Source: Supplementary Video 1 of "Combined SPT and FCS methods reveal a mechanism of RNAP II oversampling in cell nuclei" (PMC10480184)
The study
The authors combine single particle tracking (SPT) and fluorescence correlation spectroscopy, first calibrated on fluorescent beads, to measure how RPB1, the catalytic subunit of RNA polymerase II, moves in living human U2OS osteosarcoma cells.

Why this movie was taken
It is given as an example of the SPT recordings. The cells stably express amanitin-resistant RPB1 fused to a Halo tag, kept in α-amanitin so that endogenous RPB1 is not re-expressed; no other treatment is mentioned. The tag is labelled sparsely with the dye JF549 (0.1 nM) so that single molecules can be seen as bright spots (grey). Imaging is by inclined light-sheet (HILO) illumination at 561 nm, 37 °C. The methods give 10 ms per camera frame; no clock is printed and the playback interval is not stated. The view is a small crop, one panel. The red line is not explained but is presumably the software-reconstructed track. Scale bar 0.5 µm.

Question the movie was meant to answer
Can a single labelled RPB1 molecule be detected and followed from frame to frame, and how does it move?

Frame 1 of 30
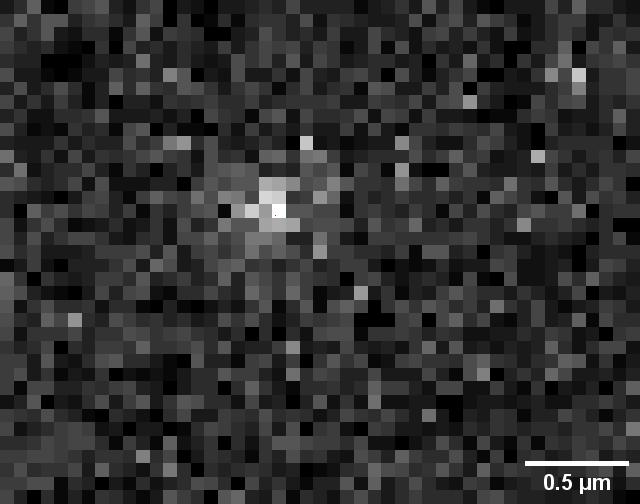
One RPB1 molecule, the catalytic core of an RNA polymerase II complex, is probably what we see here inside a U2OS nucleus. The polymerase normally alternates between diffusing through the nucleoplasm, briefly sampling chromatin, and engaging DNA: it assembles at promoters, pauses, then elongates along the gene. From other work, a freely diffusing polymerase can cover a few hundred nanometres in 10 ms, whereas one held on chromatin moves only tens of nanometres, jostled along with the DNA fibre. Step size over time should therefore hint at which state a molecule is in. α-Amanitin keeps the endogenous RPB1 out of play, so the resistant Halo fusion has to carry transcription, and the sparse JF549 labelling leaves most polymerases dark; the unlit nucleoplasm here is not empty of them.

At this moment one labelled molecule stands out above single-pixel noise, with a core roughly 0.2 µm across and a faint surround. That is about the size optical blur gives a point emitter, so it says nothing about the enzyme's own size. The compact core suggests limited movement during the exposure, but one frame cannot separate bound from slowly diffusing polymerase, nor prove a single dye. No track is drawn yet.

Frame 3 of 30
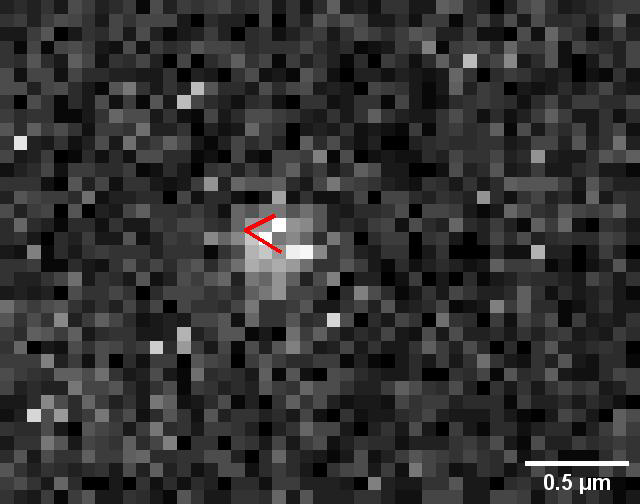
This RPB1 molecule is now moving, and its steps look too long for a polymerase simply jostled on chromatin. The reconstructed track shows a shift of about 0.16 µm, then one of about 0.2 µm that turns sharply back, leaving the molecule roughly 0.18 µm from its start. If each step took 10 ms, that corresponds to an apparent diffusion coefficient on the order of 1 µm²/s, slower than expected for a freely diffusing polymerase. The reversal fits a thermal random walk rather than directed travel, and elongation, at tens of base pairs per second, could not move the enzyme this far.

The molecule may be diffusing through crowded nucleoplasm or touching chromatin briefly; two steps cannot tell, since a free molecule also takes short steps. The image is broad and uneven, perhaps smeared by motion, so localisation error may inflate the steps. The compact core in frame 1 was therefore weak evidence for confinement.

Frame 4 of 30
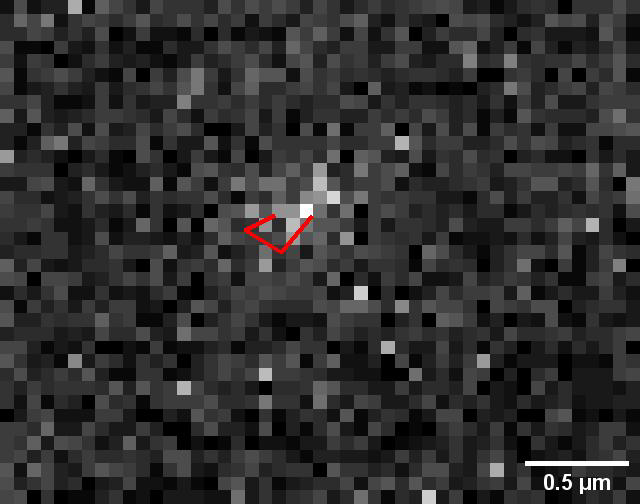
The RPB1 molecule is still mobile: it takes a third step of about 0.23 µm, at a sharp angle to the last one and roughly away from where it began its second step. Three successive steps of 0.16 to 0.23 µm strengthen the case against a polymerase steadily held on chromatin, and keep the apparent diffusion coefficient near 1 µm²/s if each step took 10 ms. The molecule nevertheless ends only about 0.18 µm from its start after nearly 0.6 µm of path. Crowding or brief chromatin contacts could cause such turning back, but so could chance in an ordinary random walk, or localisation error.

Its image is now dimmer and drawn out roughly along the direction of travel, as expected if the enzyme moved during the exposure. It may also be drifting out of the focal plane; with so few photons, its shape and the slightly longer step do not show a change of state.

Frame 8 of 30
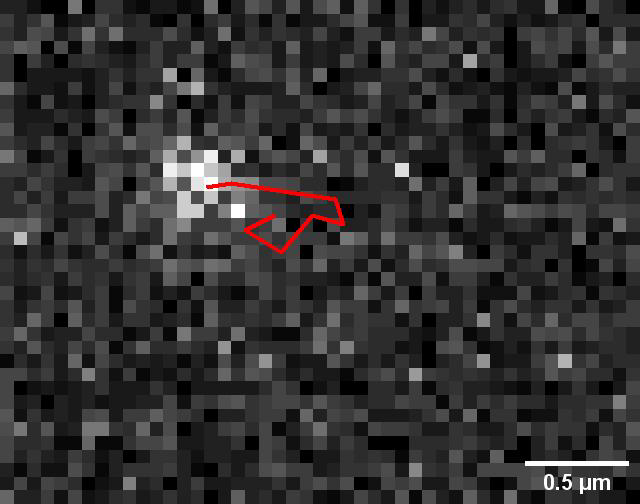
The RPB1 molecule probably goes from short, turning moves to one long excursion through the nucleoplasm, then a short step again. Its steps are about 0.16 and 0.13 µm, then 0.51 µm back past its starting point, then 0.12 µm. At 10 ms per frame, the six short steps give roughly 0.7 µm²/s, and at that mobility a 0.5 µm step would be very rare; at the roughly 4 µm²/s reported for free RPB1 in mouse stem cells (PMC10442225) it would be unremarkable. One guess is that the polymerase was slowed by crowding or brief chromatin contacts, escaped, and slowed again.

A false link is the main alternative: the spot is dim and diffuse before and after the jump, so one molecule may have faded as another came into focus, although no spot clearly stays behind. The brighter image now suggests better focus, not binding; its core shifts by about 0.15 µm, so the last short step is real movement.

This is not the only labelled polymerase here: a separate haze sits about 1.8 µm away, at the edge of the view, for roughly three frames around the jump and is then gone. It lies too far off to explain the jump, but it shows that labelled neighbours do pass through.

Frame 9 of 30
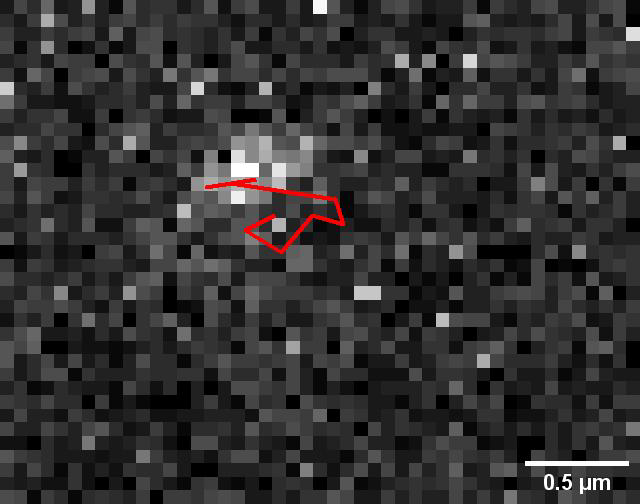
The RPB1 molecule reverses and stays mobile, so my suggestion that the polymerase slowed again after its long excursion now looks weak. Its new step is about 0.24 µm, almost straight back and twice as long as the one before; over 10 ms it implies about 1.4 µm²/s, within the scatter expected for one mobile population. Chromatin jostling is too small to explain it, and the reversal again argues for thermal diffusion.

After eight steps and about 1.75 µm of path, the molecule lies only 0.2 µm from its start. A free random walk with these steps would typically end farther away, but would finish this close about one time in fourteen, so trapping in a local nuclear compartment is only a guess.

Its image is dimmer and broader, consistent with movement during the exposure or drift out of focus. Both the spot and the track shift the same way, which supports this step, though not the earlier long link.

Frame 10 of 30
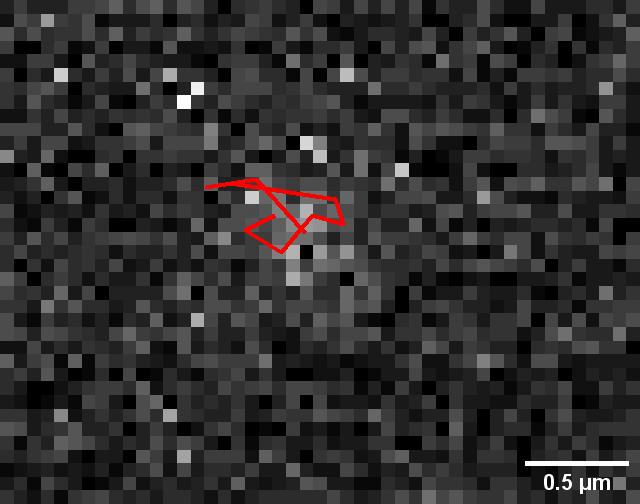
The RPB1 molecule makes another large move, about 0.34 µm, cutting back across its earlier path. If this took 10 ms, the step alone corresponds to about 2.9 µm²/s, and all nine steps together average roughly 1.7 µm²/s. At that mobility even the earlier 0.51 µm excursion is not exceptional, so my earlier reading of a slowed polymerase that escaped is no longer needed: one mobile population can produce this range of steps.

The bright patch has gone from its previous site and only weak, diffuse signal surrounds the new endpoint, so the direction is credible but the step length is not precise. The molecule probably moved during the exposure, left the focal plane, or both; dimming does not mean binding or release.

After about 2.1 µm of path it lies only 0.16 µm from its start. Local confinement by chromatin or repeated weak contacts remain possible, but chance and localisation error could also explain it.

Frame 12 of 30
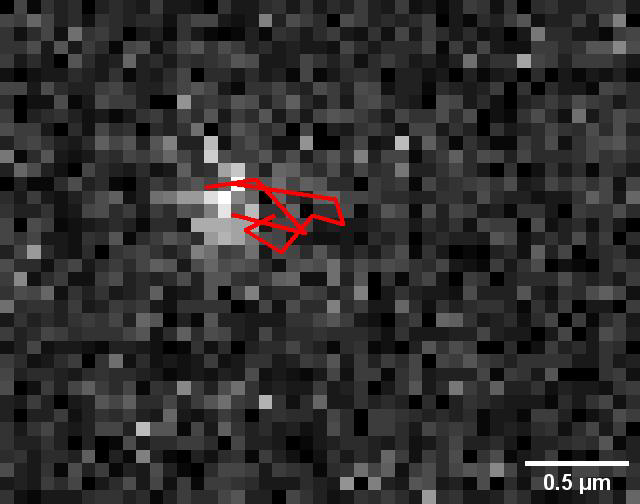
The RPB1 molecule probably drifted to the edge of the focal plane and then returned: the signal sinks to a faint haze and the track does not grow for one frame, then a bright spot appears on the far side of the earlier path. The haze stays within about 0.1 to 0.2 µm of the last position, so the polymerase was probably blurred rather than dark, and the recovery shows that the preceding fading was not permanent bleaching, if this is the same molecule.

The new link spans about 0.36 µm over two frame intervals. At 20 ms this corresponds to roughly 1.6 µm²/s, matching the earlier average, so no change of state is needed. At that mobility the polymerase would move about 0.2 µm in depth per frame, enough to carry a molecule at the edge of focus out and back. Sparse labelling favours one molecule, but a newcomer cannot be excluded, and the straight link hides the route taken.

Its image is stretched over about 0.4 µm, across the link's direction, which suggests movement during the exposure rather than chromatin-bound arrest.

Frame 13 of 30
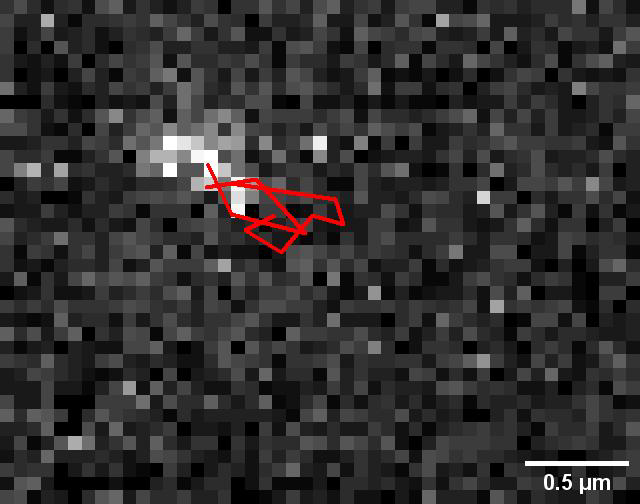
The RPB1 molecule stays mobile, and this exposure seems to catch it in transit. Its image is a bent streak nearly 0.5 µm long, running from beside the last track point, along the new link and on past it, as expected if the polymerase kept diffusing while the camera collected its light. The track endpoint is therefore an average position along that path. This continuity makes the new link more credible than the earlier long ones, though two overlapping molecules or sparse photons could also give an uneven streak.

The step is about 0.27 µm, equivalent to roughly 1.8 µm²/s over 10 ms, so it needs no change of state and argues against chromatin-bound arrest. The molecule is now about 0.4 µm from its start, its farthest yet. Free diffusion at this mobility would leave it that close or closer about one time in five, which further weakens my guess of local trapping.

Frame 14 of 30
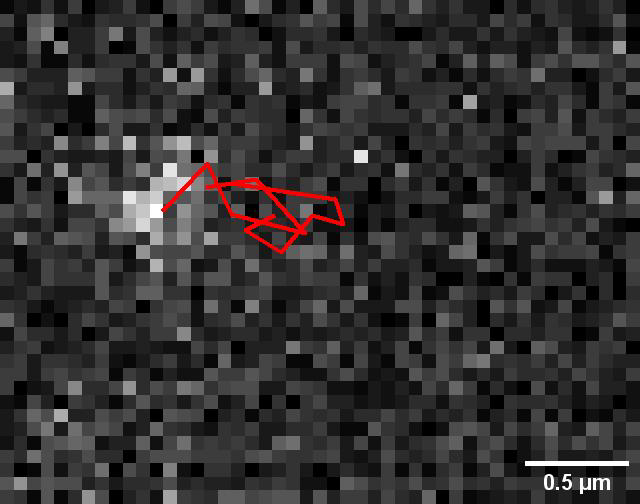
The RPB1 molecule moves beyond the ground it had covered before, behaving like a polymerase diffusing through nucleoplasm, not one held on a gene. Its new step is about 0.31 µm, equivalent to roughly 2.4 µm²/s over 10 ms, and the track as a whole still averages about 1.7 µm²/s, so no change of state is needed.

The previous streak reached past its own track point toward the new site and has now gone, which supports the same molecule having continued onward. The image is dimmer, spread over about 0.4 µm and drawn out roughly along the step, so the polymerase probably moved during this exposure too, perhaps also defocusing.

After about 3 µm of path, it is about 0.54 µm from its start, again its farthest. Free diffusion at this average would leave it that close or closer about one time in four, so local trapping, my earlier guess, now has little support. Brief chromatin encounters between frames would still be invisible.

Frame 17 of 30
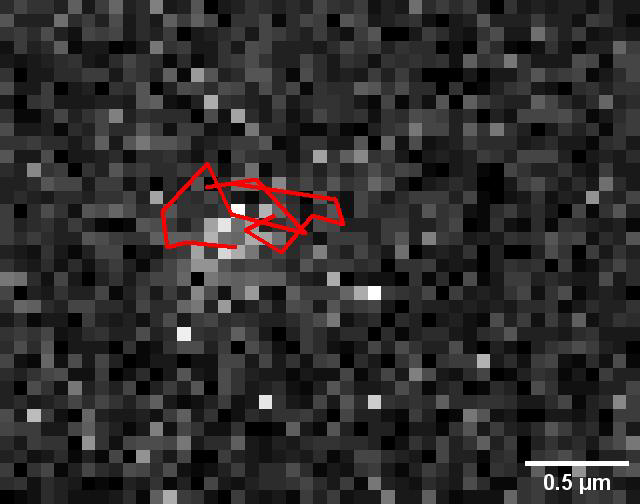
The RPB1 molecule turns back from its farthest excursion and re-enters nucleoplasm it had already crossed, still behaving like a mobile polymerase. Its steps are about 0.18, 0.09 and 0.24 µm, averaging roughly 0.8 µm²/s at 10 ms per frame. Three steps this short would arise about one time in five at the earlier average, so slowing by a brief chromatin contact is possible but not needed.

The image is compact at the first step, then sinks to a broad haze at the shortest one, so that step is poorly localised and is weak evidence for binding. The signal then returns as a streak about 0.4 µm long, angled across the last link, as expected from movement during the exposure.

After about 3.5 µm of path, the molecule is only 0.24 µm from its start. Free diffusion would leave it this close roughly one time in seventeen, so local confinement regains slight support, though a single endpoint cannot establish it.

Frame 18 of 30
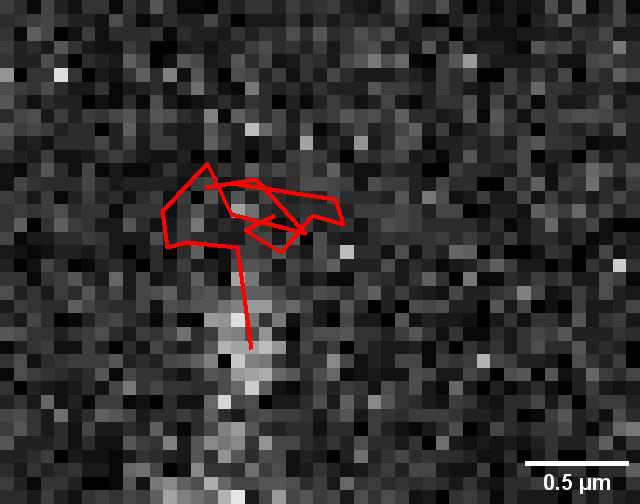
The RPB1 molecule probably breaks out of the region it had been recrossing, with a step of about 0.49 µm. Over 10 ms that step alone corresponds to about 6 µm²/s, but the track average rises only to about 1.8 µm²/s, and one mobile population would make a step this long about once in thirty. The polymerase need not have changed state, though release from a weak chromatin contact remains a guess. The previous site has emptied, and the new image is stretched over about 0.45 µm, roughly along the step, as expected for movement during the exposure.

The molecule is now about 0.65 µm from its start, its farthest yet, after 4 µm of path, so the slight support I gave local confinement at frame 17 no longer holds.

A separate haze, brightest at the crop's lower edge, may be a second labelled RPB1 entering view or focus. That makes an identity swap in this link harder to exclude.

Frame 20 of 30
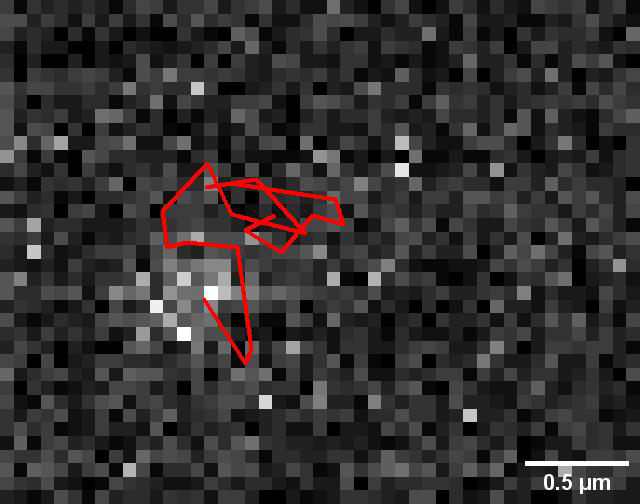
The RPB1 molecule barely shifts, then turns back sharply toward nucleoplasm it had left, as expected of a polymerase still diffusing. Its steps are about 0.08 and 0.37 µm, equivalent at 10 ms each to 0.14 and 3.4 µm²/s. They average about 1.8 µm²/s, matching the whole track. One mobile population at that rate would make so short a step about one time in thirteen, so a brief chromatin contact is possible but not needed.

During the short step its image is broad, with haze reaching toward the next site, so the polymerase was probably moving within the exposure and that endpoint is imprecise. This haze also makes the return link more credible. The signal then becomes a diffuse patch over 0.4 µm wide, and its former site is empty.

The possible second RPB1 is no longer distinct; if real, it left focus or went dark, so an identity swap remains possible. The tracked molecule is now about 0.52 µm from its start, which gives no clear sign of trapping.

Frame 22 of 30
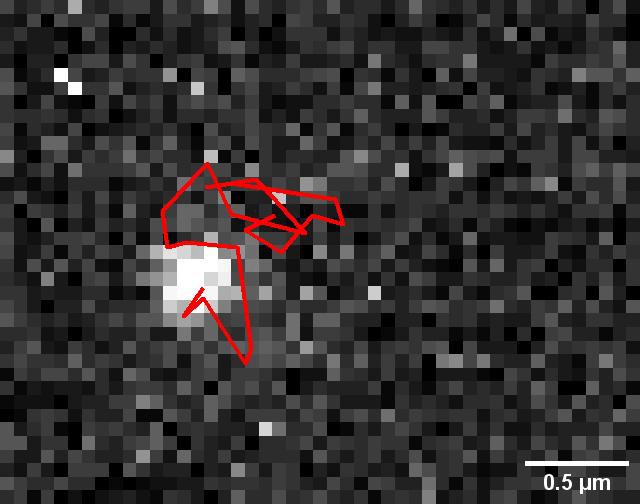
The RPB1 molecule lingers locally, but it is probably not yet held on chromatin. It steps about 0.13 µm away and then 0.16 µm almost straight back, ending only 0.05 µm from where it was two frames ago. At 10 ms per frame these steps average about 0.5 µm²/s. One mobile population at the earlier 1.8 µm²/s would make two steps this short about one time in eight, so slowing by crowding or a weak chromatin contact is possible but not required.

The signal gathers from a diffuse patch into a much brighter spot about 0.35 µm across. Better focus and less roaming during the exposure may contribute, but the spot gives about 1.4 times the light of the brightest earlier images and is no narrower than a frame ago, when sharper focus alone should have narrowed it. A second labelled polymerase overlapping the first is therefore at least as likely, and brightness cannot be read as binding. The spot's centre shifts by nearer 0.2 µm than the track suggests, more than chromatin jostling would give, unless a second molecule pulled it. Whether either is binding depends on whether it stays put over the next frames.

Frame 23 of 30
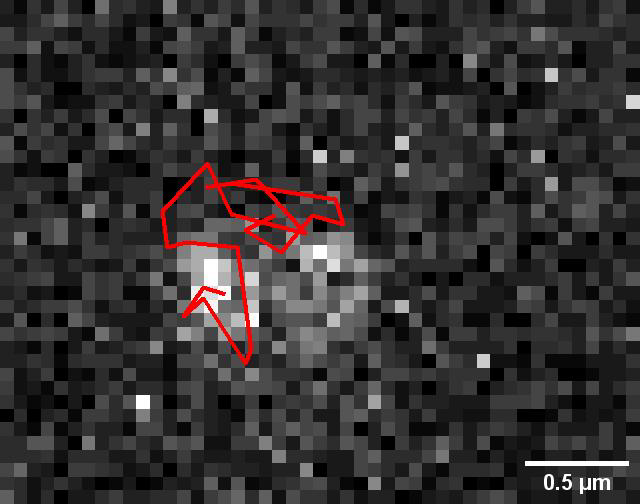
The RPB1 molecule still lingers, but a second labelled polymerase is now probably nearby. The new step is only about 0.11 µm, and the last three average roughly 0.45 µm²/s at 10 ms each. One mobile population at 1.8 µm²/s would make three given steps this short only about once in 24, but a run this slow somewhere in a track of this length would turn up by chance in roughly two tracks out of five. Slowing by crowding or weak chromatin contact therefore gains no real support, and the spot has dimmed and broken into an uneven shape, so the polymerase does not look stably held in focus.

A broad haze has appeared about 0.5 µm away, probably another RPB1, partly out of focus. The two sites together give nearly twice the light of a typical bright single spot in this movie, which fits two dyes far better than one molecule dividing its light between two places. They probably overlapped when the spot was so bright a frame ago. The new endpoint lies on the side facing the haze, which may have biased it. Identity is therefore less certain from here.

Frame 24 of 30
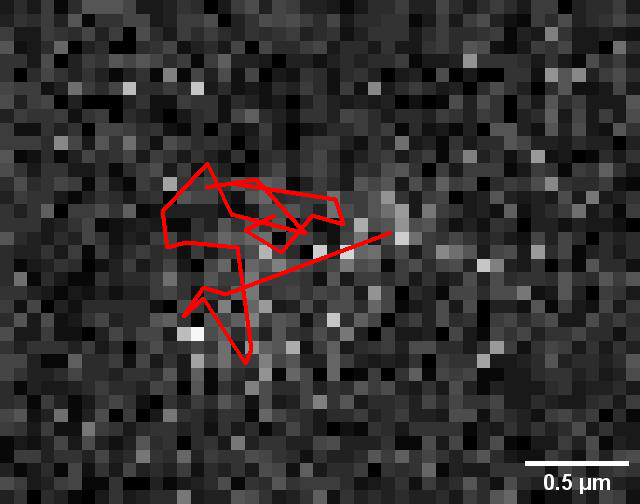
The track has probably switched from one RPB1 molecule to another, so this link should not be read as polymerase movement. It spans about 0.85 µm. Over 10 ms that would need roughly 18 µm²/s, ten times the track's earlier average; at that average, a step this long would occur only a few times in 100,000.

The simpler reading is that the molecule that had lingered has slipped out of focus: its bright spot is gone, but a weak, broad haze remains about 0.25 µm from where it was, an ordinary step away. Bleaching is therefore less likely. The neighbouring haze has moved off as well, and weak, scattered signal now lies near the new endpoint, about 0.4 µm further on, an ordinary step for a second mobile polymerase. Two separate faint patches are what two molecules would leave.

A single molecule caught on a rare fast run across both sites is still possible, but less likely. The lingering stretch ends without showing stable binding: a chromatin-held RPB1 in focus should have stayed visible, unless its dye failed. The new endpoint is so dim that its position is uncertain.

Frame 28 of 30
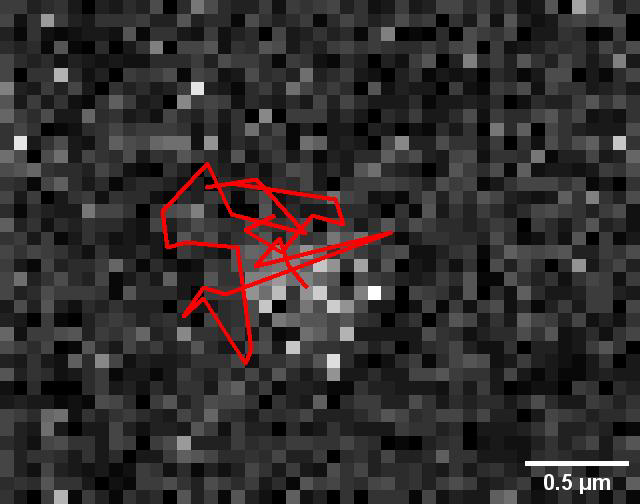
The original RPB1 molecule has probably come back into focus, as expected if it had only drifted out of the focal plane. A bright spot reappears about 0.2 µm from where the molecule last lingered two frames earlier, an easy distance at about 0.5 µm²/s. The track's 0.67 µm return from its outlying point would instead need about 11 µm²/s, so that point was more likely a second polymerase or scattered noise.

The molecule then takes three short steps, about 0.17, 0.13 and 0.14 µm, averaging roughly 0.55 µm²/s. One population at 1.8 µm²/s would produce three given steps this short about one time in sixteen, but a run this slow somewhere in a track this long is more likely than not by chance, so crowding or weak chromatin contact is possible but not needed. Its image fades and spreads, gathers into a very bright spot about 0.3 µm across, then disperses into haze over roughly 0.5 µm by the next frame. That single sharp exposure is as narrow as an in-focus molecule and no brighter than other good single spots, so it probably reflects better focus and little motion, perhaps a brief contact, but not stable engagement in transcription. A newcomer cannot be excluded.

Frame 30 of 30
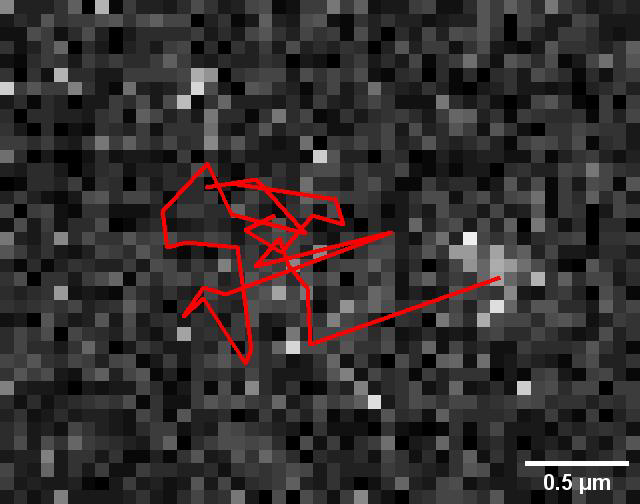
The original RPB1 molecule probably resumes faster diffusion and then fades, and the track's last link passes to a second labelled polymerase. First it moves about 0.27 µm, roughly 1.8 µm²/s over 10 ms. Its image is drawn out over about 0.5 µm along that step, so the lingering ends without stable chromatin engagement.

In that same exposure a separate haze already lies about 1 µm away, so two molecules are lit at once. By the final frame the first site has lost its clear signal; a weak haze 0.2 to 0.3 µm from it may be the same polymerase out of focus, though dye failure or bleaching remains possible. A curved streak sits about 0.2 µm from the earlier distant haze, an ordinary step for a mobile RPB1. The drawn link of about 0.96 µm would instead need some 23 µm²/s. One molecule racing between both sites is far less likely.

Overall, one RPB1 can probably be followed for stretches, moving mostly as a diffusing polymerase at 1 to 2 µm²/s. The longest links reflect uncertain identity, and brief chromatin contacts remain unproven.

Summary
RNA polymerase II normally alternates between diffusing through the nucleoplasm, briefly sampling chromatin, and engaging genes. Sparse JF549 labelling reveals only occasional RPB1 molecules. Here, probably one labelled RPB1 wanders through a U2OS nucleus while others pass by (frames 5–7, 18, 23–24 and 29–30); times below assume 10 ms per frame.

From 0 to about 130 ms (frames 1–14) it moves by turning, uneven steps, averaging about 1.7 µm²/s, and sinks to a faint haze for one frame before reappearing at frame 12. It then recrosses earlier ground (frame 17), leaves by a longer step (frame 18), and takes shorter steps in frames 21–23 (200–220 ms). The very bright image at frame 22 is probably two overlapping molecules, because two patches are visible in the next frame.

At frame 24 the track probably jumps to another molecule, while a weak haze stays near the original site. The original polymerase probably returns to focus, takes short steps until frame 28, then moves on and fades by frame 30 (290 ms), where the last link probably captures a second RPB1. Stable engagement on chromatin is never shown.

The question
The movie answers this partly. A single labelled RPB1 can be detected: bright spots stand above the noise in frames 1, 8 and 14, although a single dye is assumed, since no bleaching step confirms it. It can probably be followed through most of frames 1–23, despite the gap before frame 12 and possible swaps at frames 7, 18 and 22.

It moves like a thermally diffusing polymerase, with steps of mostly 0.1–0.5 µm and turns in all directions. In another recording from the same paper (its label and interval are not given here), a molecule stays within about 0.1 µm, with steps near 0.04 µm and rarely above 0.08 µm; only one or two steps here are that short. Streaked images (frames 13–14) support movement during the exposure. Links at frames 24 (0.85 µm), 25 (0.66 µm) and 30 (0.96 µm) are probably identity errors; without them the track averages about 1.5 µm²/s. One track cannot establish bound and free fractions.

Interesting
Slow stretches: RPB1 moves at about 0.5 µm²/s in frames 21–23 and 26–28. This could mean crowding or weak chromatin contacts. Confidence is very low: one mobile population would give at least one such run in most tracks this long, and two in roughly one of three to six. State modelling of many tracks would be needed, with and without blocked initiation. Triptolide or flavopiridol has been reported to halve bound RPB1, to about 15% (PMC6522219).

Slow for a free complex: free RPB1 in mouse stem cells diffuses at about 4 µm²/s, and bound RPB1 below 0.1 µm²/s (PMC10442225). The 1–2 µm²/s here might reflect bound partners or repeated weak contacts. Confidence is low: blur biases the estimate down, and a 30-frame track favours slow molecules. If the focal depth is about 0.7 µm, a molecule at 1.5–1.75 µm²/s would stay trackable to frame 23 only about once in twenty, and one at 4 µm²/s less than once in a hundred. The length of this track therefore points to selection of a rare example, a hidden identity swap, or restricted depth. Shorter exposures and 3D tracking would help.

Returning to visited ground: by frame 23, after nearly 5 µm of path, RPB1 lies about 0.45 µm from its start. This could mean local trapping, but free diffusion would do so about one time in seven, and its turns show no backward bias. Turning-angle analysis of many 3D tracks, alongside labelled chromatin, could decide.

